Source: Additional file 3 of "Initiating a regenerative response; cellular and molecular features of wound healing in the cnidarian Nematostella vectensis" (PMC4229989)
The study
The authors puncture or cut juvenile polyps of the sea anemone Nematostella vectensis, follow how the wounds heal, and test which genes and signalling pathways are involved.

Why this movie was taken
It is part of the basic description of puncture wounds in live animals. A glass needle is passed through the ectoderm and endoderm of the aboral part of the body, between the base of the mesenteries (endoderm-derived internal structures) and the aboral tip, leaving a wound on each side. No drug treatment is mentioned for this movie. The polyp is stained with acridine orange (green), used as a general counterstain to make structures visible, excited at 488 nm and filmed on a confocal microscope. Animals were held by suction pipettes under a coverslip. There is a single panel; a red arrow with the label "Mesentery / Injury site" appears in the first frame. Photos were taken every 15 s over about the first three hours after injury; no clock or scale bar is visible in the frames supplied.

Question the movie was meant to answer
What do the tissues at and near the puncture, including the mesenteries, do during the first hours after injury?

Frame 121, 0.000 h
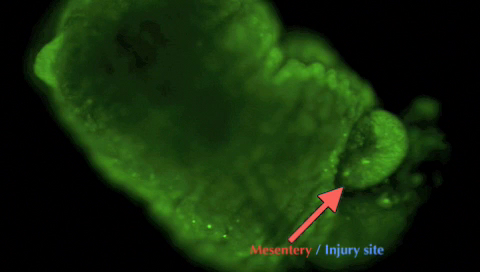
This juvenile polyp is essentially a two-layered tube, with an outer ectoderm and an inner endoderm separated by mesoglea and enclosing a fluid-filled gut cavity. Mesenteries, folds that carry muscle and digestive tissue, hang into that cavity. In adult Nematostella, ring muscle spans the column wall while the longitudinal muscles lie in the mesenteries, all of endodermal origin [PMC4088927]; they work against the gut fluid as a hydrostatic skeleton. A hole through both layers therefore breaches the barrier to seawater and lets pressure and gut contents escape. The experiment asks how the epithelia close that hole, and whether internal tissue takes part.

The wound is probably already about an hour old, because the opening title places this sequence at hours 1–3 after injury, and it still looks open. The arrow marks the rounded, densely stained mass with a darker core at the injury site as mesentery, so the polyp has probably pushed mesentery out through the hole, although the stain alone could not exclude everted wall. Loose clumps just outside are probably cells and mucus shed from the wound. The neighbouring wall is creased into folds, consistent with a contracted polyp, though the holding pipettes could also deform it. Acridine orange binds nucleic acids and also gathers in acidic organelles of living cells [PMC10459729], so it outlines tissue generally and does not identify dying cells.

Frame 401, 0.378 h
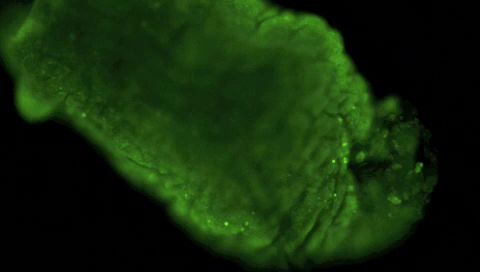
The polyp draws the protruding mass back inside, but not for good. The mass shortens against the body and is gone within about six or seven 15-second photographs of the animal starting to move. Almost at once the whole polyp contracts into a compact ball, and a blurred lobe already projects beyond the wound in that photograph. As the body re-extends, a lobe lies sharply among the clumps for about two photographs and is then withdrawn again (0.21–0.22 h). Expulsion during contraction and withdrawal on extension fit mesentery squeezed out by cavity pressure. In another anemone, Exaiptasia, contraction into a ball is thought to force mesentery-borne threads out through body pores, and elongation to draw them back [PMC5322752]. A shift out of the focal plane could still hide some of the mass.

For the rest of the interval no lobe is clearly outside, while the body wall changes shape repeatedly and deep creases run toward the wound. Muscle probably gathers the wall around the gap, narrowing it before cells have had time to migrate or divide much. The notch beside the clumps remains dark, so this is not evidence of an epithelial seal. The opening image is held unchanged for the label, so early timing is uncertain.

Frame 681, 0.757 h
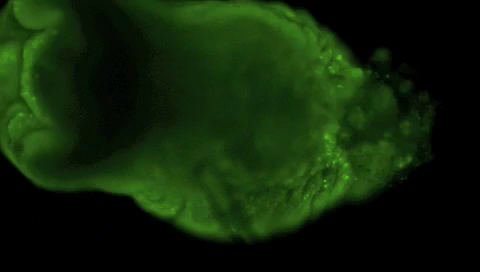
The wound still communicates with the gut cavity, because rounded lobes come out and go back at least four times (near 0.50, 0.57–0.58, 0.69 and 0.72 h) and have largely gone from view by the current frame. Near 0.50 h a kidney-shaped lobe lies among the clumps, and near 0.72 h several rounded lobes lie side by side. Several lobes at once fit loops of a folded mesentery cut across better than a single detached ball of tissue.

The last emergence comes directly after the whole polyp has shortened into a compact ball and started to re-extend, the same order as at the earlier contraction. Contraction therefore probably raises cavity pressure and pushes mesentery out, and relaxation or mesenteric muscle draws it back. Lobes also appear without a full contraction, so smaller squeezes may be enough.

The body swings between broad and elongated shapes, with a large bulge lasting a single photograph, as expected of a hydrostatic skeleton. The opposite bulge also goes away, favouring temporary wall deformation over a fixed second wound. Clumps stay gathered at the wound, probably held by mucus, and bright puncta concentrate along its margin; their identity is unknown. No continuous epithelium visibly spans the gap.

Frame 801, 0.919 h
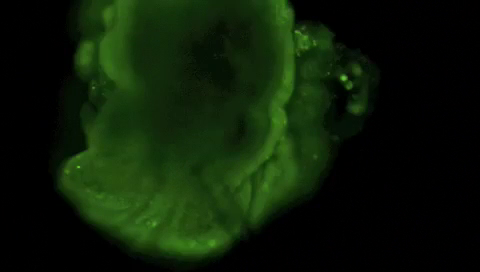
For most of this interval the polyp holds a fairly steady posture, broken only by brief shape changes, and no large rounded mass re-emerges at the wound. Puckers along the flanks, running toward the puncture, suggest that sustained muscle contraction is gathering the wall. Then, within about two photographs (some 30 seconds), the body abruptly shortens and swings to a new orientation. That is far too fast for cell migration or growth. It resembles the earlier whole-body shortenings, so muscle is the likely driver, although rotation or slippage in the pipettes could contribute.

The loose clumps stay beside the body through this swing, so they are probably anchored by mucus or strands of damaged tissue rather than drifting freely. Small bright lobes now lie along the side of the body away from the wound. They are probably folded tissue of the other, oral, end brought into view by the shortening; a second puncture is possible but nothing here marks one. The new posture hides the wound margin, so the absence of the mass does not show that the gap has sealed.

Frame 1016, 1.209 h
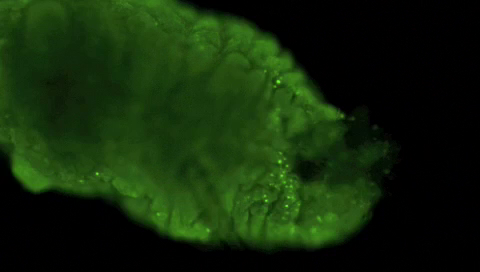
The wound has not visibly sealed nearly two hours after injury, because the polyp twice pushes tissue out through it. As the animal re-extends from the shortening described last, a rounded lobe comes out against the wall and stays for about 14 photographs, some three to four minutes (0.93–1.00 h), before it is drawn in. The polyp then contracts into a ball at 1.12 h, re-extends, and shortens again about a minute and a half later. A large lobe with a thick, striated outer layer and a darker core protrudes through that second shortening (1.15–1.18 h) and is then gone, leaving a dark hollow in its place. Its structure and its return to the same spot favour still-attached mesentery over a detached ball, though refocusing could contribute.

Shortening and protrusion keep coming together, which supports pressure or local squeezing as the force. The single photograph with a smooth wall around a large dark cavity may simply cut deeper through the gut, so it need not mean greatest swelling. The lobes at the end away from the wound return whenever the body shortens, as expected of a folded oral end rather than a second wound.

Bright puncta stay banded along the wound-side crease through these changes, so they probably sit in the wall tissue; their identity remains unknown.

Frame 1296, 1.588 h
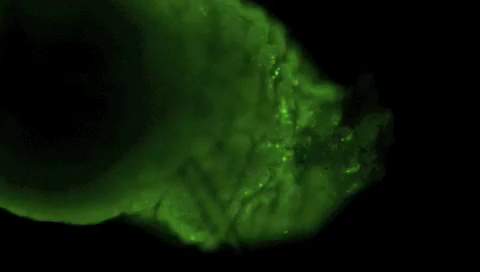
The polyp contracts hard and refills despite its wound. From an elongated posture it shortens, folds into a compact ball and re-extends in about four photographs, roughly one minute (1.32–1.35 h). The speed and the full recovery show working muscle. In the ball the clumps blur and the puncta-bearing tissue forms the rim, with only a faint shape projecting beyond it, so the wounded end has mostly moved out of focus.

Mesentery again follows the contraction out. Within about a minute of the ball two rounded lobes sit side by side at the wound (1.35–1.36 h), one remains at 1.37 h, and another broad lobe with a striated rim protrudes at 1.40 h without a full contraction before it. No large lobe is clear for the rest of the interval, but repeated protrusion shows that the gap had not closed firmly by then. The dark gap between the wall lobes also remains visible on extension.

The trunk later surrounds a broad dark region, probably unstained gut fluid crossed by the optical section. Tilt and focus change its size, so it is a poor measure of inflation. Clumps remain attached, with a few particles scattered beyond them, suggesting continued shedding. The straight dark bars on the lower flank stay fixed as tissue moves, so they are probably holding equipment rather than creases.

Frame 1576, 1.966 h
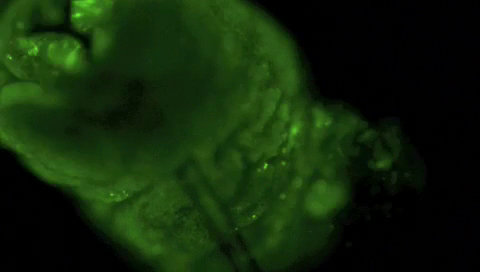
The wound is probably still open, or closed only by tissue weak enough to be pushed aside, more than two hours after injury, and the link between contraction and protrusion is now regular. The whole polyp contracts into a ball three times, near 1.60, 1.74 and 1.91 h, each lasting only a few photographs. Each time a blurred lobe projects beyond the rim during or just after the contraction, and a sharp, rounded lobe lies outside the wound as the body re-extends. It is then withdrawn or fades from view over one to a few minutes. Another large lobe emerges near 1.87 h from an ordinary contracted posture, so a full ball is not required. A smaller, smooth lobe remains at the margin at the end.

The large lobes have a thick, finely striated outer layer around a granular core with bright puncta, and they bend like loops. This favours mesentery, although the last small lobe could be swollen wall.

Transverse creases form along the flanks as the polyp contracts, then flatten, with puncta still following the wound-side crease. The clumps remain tethered. Brightly stained lobes around a dark branching cleft come into view at the end away from this wound, probably the drawn-in oral end rather than a second puncture.

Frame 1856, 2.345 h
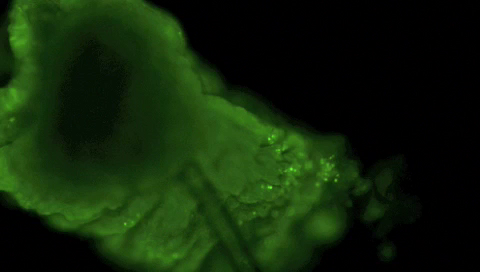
A lobe of tissue now stays outside the wound for most of the interval instead of disappearing between excursions, so the breach is probably unsealed or partly plugged by this tissue. The lobe lengthens into a blunt finger at least three times (near 2.06, 2.09 and 2.28 h) and can collapse to a small, rounded knob within one or two photographs. The second extension follows directly after a whole-body contraction into a ball (2.07 h); a further ball at 2.25 h shows the lobe blurred outside the rim and then sharp. This repeats the earlier pattern of muscle-driven extrusion. The fingers appear both in notched, contracted postures and beside a visible dark cavity, so posture alone does not separate local squeezing from general pressure. Focus and tilt may exaggerate the collapses.

When sharp, the lobe shows a smooth rim, fine striations consistent with columnar epithelium, and a core with bright puncta. That matches the mass labelled mesentery at the start, although an outpocketing of weakened wall is not excluded.

At the far end, a ring of thick lobes surrounds a star-shaped cleft (2.11 h), probably the pursed mouth region with tentacles drawn in. At the end of the interval the wounded side tapers and its puncta cluster near the tip, probably as muscle gathers the tissue. Clumps remain attached, and no clean epithelial margin is visible.

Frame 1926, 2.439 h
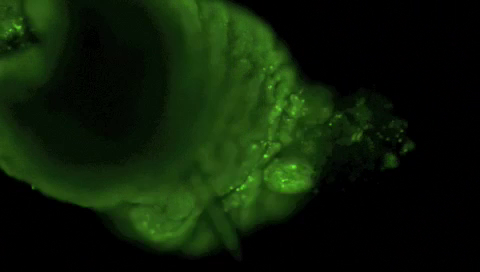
The wound-side lobe is still being pushed out and drawn back rather than settling into a fixed plug, so the breach is probably not firmly sealed. The lobe starts as a small knob and is lost from view as the wounded end tapers. It then returns, swells over about two minutes into a broad, puncta-rich dome, and shrinks to a small oval within about one minute. It is still sharp when small, so defocus alone does not explain the shrinkage, though the focal plane may now cut a smaller part of it. At its broadest it shows a thick, striated rim around a granular core, as the earlier lobes did.

Near the lobe's peak, the adjoining crease opens into a wider patch studded with puncta, then closes to a narrow band. The puncta-bearing tissue beside the lobe is therefore probably folded wall that muscle repeatedly unfolds and gathers. The lobe itself also contains puncta, so puncta alone cannot tell wall from mesentery.

No whole-body contraction into a ball occurs in this interval, yet the lobe still enlarges and shrinks, so smaller local contractions probably suffice. Clumps stay attached at the wound.

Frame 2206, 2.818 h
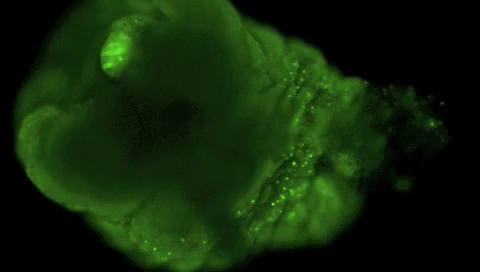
The polyp contracts into a compact ball four times in this interval (near 2.48, 2.63, 2.67 and 2.78 h), each time shortening and re-extending within about a minute or two, so its muscle still works about three hours after injury. Two of these balls come only about two minutes apart.

Contraction still drives tissue out of the wound. Just after the first ball a cluster of several bright, puncta-bearing lobes crowds the wound (2.49 h). Straight after the second, a smooth, thin-walled, hollow dome that looks continuous with the body surface bulges there for two photographs and then goes. The cluster resembles folded mesentery. The dome looks more like a blister of wall, so mesentery may not be the only tissue that gives way. A blurred lobe also shows outside after the last ball, but the small oval lobe is no longer distinct at the end. Fewer discrete excursions need not mean closure.

From about 2.63 h the optical section mostly cuts deeper, leaving the middle of the trunk about half as bright while the brightest tissue is unchanged; broad dark areas after this are therefore not evidence of swelling. The wound side shows broad, puncta-studded folds that appear continuous with the trunk, probably gathered wall. Creases converging at the end away from the clumps during contraction, and the bright lobe there, fit a pursed oral end.

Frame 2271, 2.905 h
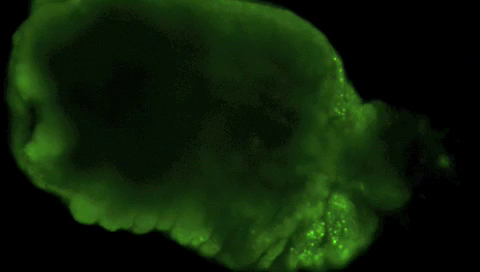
The polyp rests between strong contractions in a long, broad posture, with scalloped creases along one flank where wall muscle is probably still contracted. A wide dark cavity occupies the trunk, but the optical section now runs through the gut itself, so the darkness shows unstained lumen rather than pressure. The broad outline suggests that the cavity is not collapsed; it does not measure how much the wound leaks.

The puncta-bearing tissue alternates between a continuous band across the body and two separate patches at opposite edges. This suggests a circumferential collar of gathered wall, viewed at its surface or cut through deeper as the animal rolls or the focal plane shifts. Some earlier "opening" and "closing" of the crease may therefore have been apparent.

A smooth, faint lobe lies beyond the collar beside the tethered clumps through the later part of the interval. It could be mesentery or swollen wall, so sealing remains unproven.

At the opposite end, paired thick lobes flank a dark cleft, which narrows to a slit by the end. They match the ring of lobes around a star-shaped cleft seen there earlier, so this is probably the drawn-in oral end, perhaps with retracted tentacles or pharynx, rather than a second aboral puncture.

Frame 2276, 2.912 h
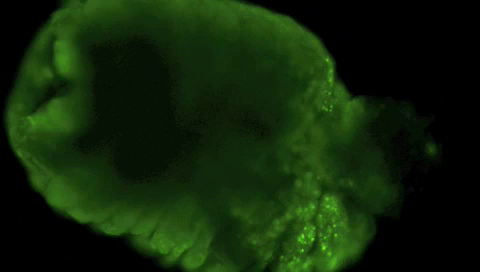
The polyp shifts slightly between two successive photographs, about 15 seconds apart, with little change in overall length. The lobes at the oral end turn further into view, the wounded end draws back only a little, and the darkest part of the cavity shrinks as the flank creases stand out. A small muscle contraction could do this; longitudinal muscle, which lies in the mesenteries of the column in adults [PMC4088927], would pull the ends together and fold the wall. A roll or change in focal plane would look much the same and may be the larger part.

The cleft opens from a slit into an oblique, branching channel between at least three lobes. That fits the oral end, with pharynx or retracted tentacles seen more nearly face on, better than a small puncture, but the mouth itself is not identifiable.

At the wound, the puncta-bearing collar, faint lobe and tethered clumps shift together with little rearrangement. No new tissue is clearly expelled, but that does not show that the epithelium has sealed.

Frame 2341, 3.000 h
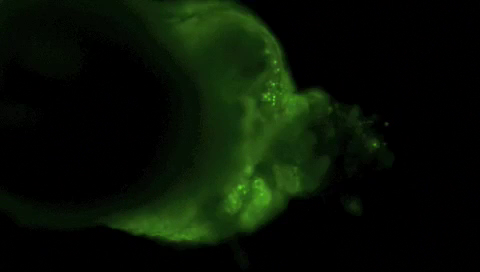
The polyp keeps changing posture without contracting into a ball: within about one photograph the oral end swings away and the body extends past it around its dark gut cavity. One flank then dents inward and smooths out again, and by the end the wounded end draws back toward the trunk while the opposite flank loses most of its creases. Such fast, reversible changes are probably local contraction and relaxation of muscle, with some roll.

The puncta-bearing collar is a continuous band when the clumps are mostly sharp, but splits into edge patches when they blur and a smooth, rounded lobe comes into view. This strengthens the reading of a ring of gathered wall, with the lobe at a different depth, and means some earlier lobe "excursions" may have been focal changes.

The wounded end closes the movie gathered and covered by faint lobes and tethered clumps. Epithelial closure is neither shown nor excluded. Other workers found that imaging cannot reliably tell a closed wound from contracted tissue in this animal, and cite about 4 h for visible closure of such needle punctures [PMC4691047], so an unsealed wound at this stage would be expected.

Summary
The polyp is a two-layered epithelial tube whose muscle works against gut fluid, so a puncture breaches both its barrier and its hydrostatic skeleton. The opening title places the sequence at hours 1–3 after injury, so movie time 0 h is probably about an hour after the puncture. At the start, a rounded mass labelled as mesentery bulges from the aboral wound beside loose clumps of probable cells and mucus. About 14 times, usually several minutes apart, the whole polyp contracts into a shortened ball and recovers within about one or two minutes (for example 0.21, 0.71, 1.12, 1.33, 1.60, 2.07 and 2.78 h). Rounded lobes are usually outside the wound during or shortly after these contractions and are then withdrawn; smaller squeezes also push them out. From about 1.9 h a lobe stays outside most of the time, until about 2.5 h. Near 2.63 h a smooth, hollow dome briefly bulges there, perhaps wall. Tissue rich in bright puncta gathers into creases and, late on, a collar near the wound. Clumps stay attached throughout. No cell migration or finished epithelial seal is visible.

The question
The movie answers this partly. Tissue, probably mesentery, is outside the wound at the start (0 h), and lobes come and go there for most of the movie. They have a thick, striated rim around a granular core, sometimes lie several together (0.72, 1.36 h), and match the labelled mass; in the companion first-hour movie of a punctured polyp, tissue labelled mesentery also lies in the hole. The body wall contracts repeatedly and gathers around the injury (folds at 0.919 h, puncta-studded creases at 2.818 h), which probably narrows the gap. The mesenteries therefore probably lie at or in the wound for hours. The general stain cannot exclude swollen wall for every lobe, nor show whether mesentery helps healing or is passively squeezed out. Closure, the second wound and cell-level repair remain unresolved. Lobes at the far end are probably the drawn-in oral end. Visible closure of such punctures has been put at about 4 h [PMC4691047].

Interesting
1. Mesentery is repeatedly expelled as the body contracts and drawn back as it extends (0.21, 1.35, 1.61, 2.09 h). In Exaiptasia, ball-like contraction is thought to eject mesentery-borne threads through body pores by water pressure, and elongation to draw them back [PMC5322752]. Confidence is moderate to high for the timing, moderate for pressure as the cause, because focus shifts during contraction. Test: record cavity pressure with a labelled mesentery, and repeat with muscle relaxed.

2. Bright puncta stay in creased tissue near the wound and are conspicuous there at 2.818 h. They could be stinging, gland or dying cells, or acidic organelles. Confidence is high that they sit in tissue but low for any wound response, since similar puncta are scattered over the whole column in the companion first-hour movie; gathering of wall may simply crowd them. Test: combine minicollagen, mucin and TUNEL labelling, with unwounded controls.

3. Loose clumps stay tethered beside the wound throughout the recording, through violent body movements. They could be a mucus-bound plug or merely trapped debris. Confidence is high for persistence, low for function. Test: stain mucus and viability dyes, then remove the clumps gently and compare leakage of a fluorescent dextran and closure time.

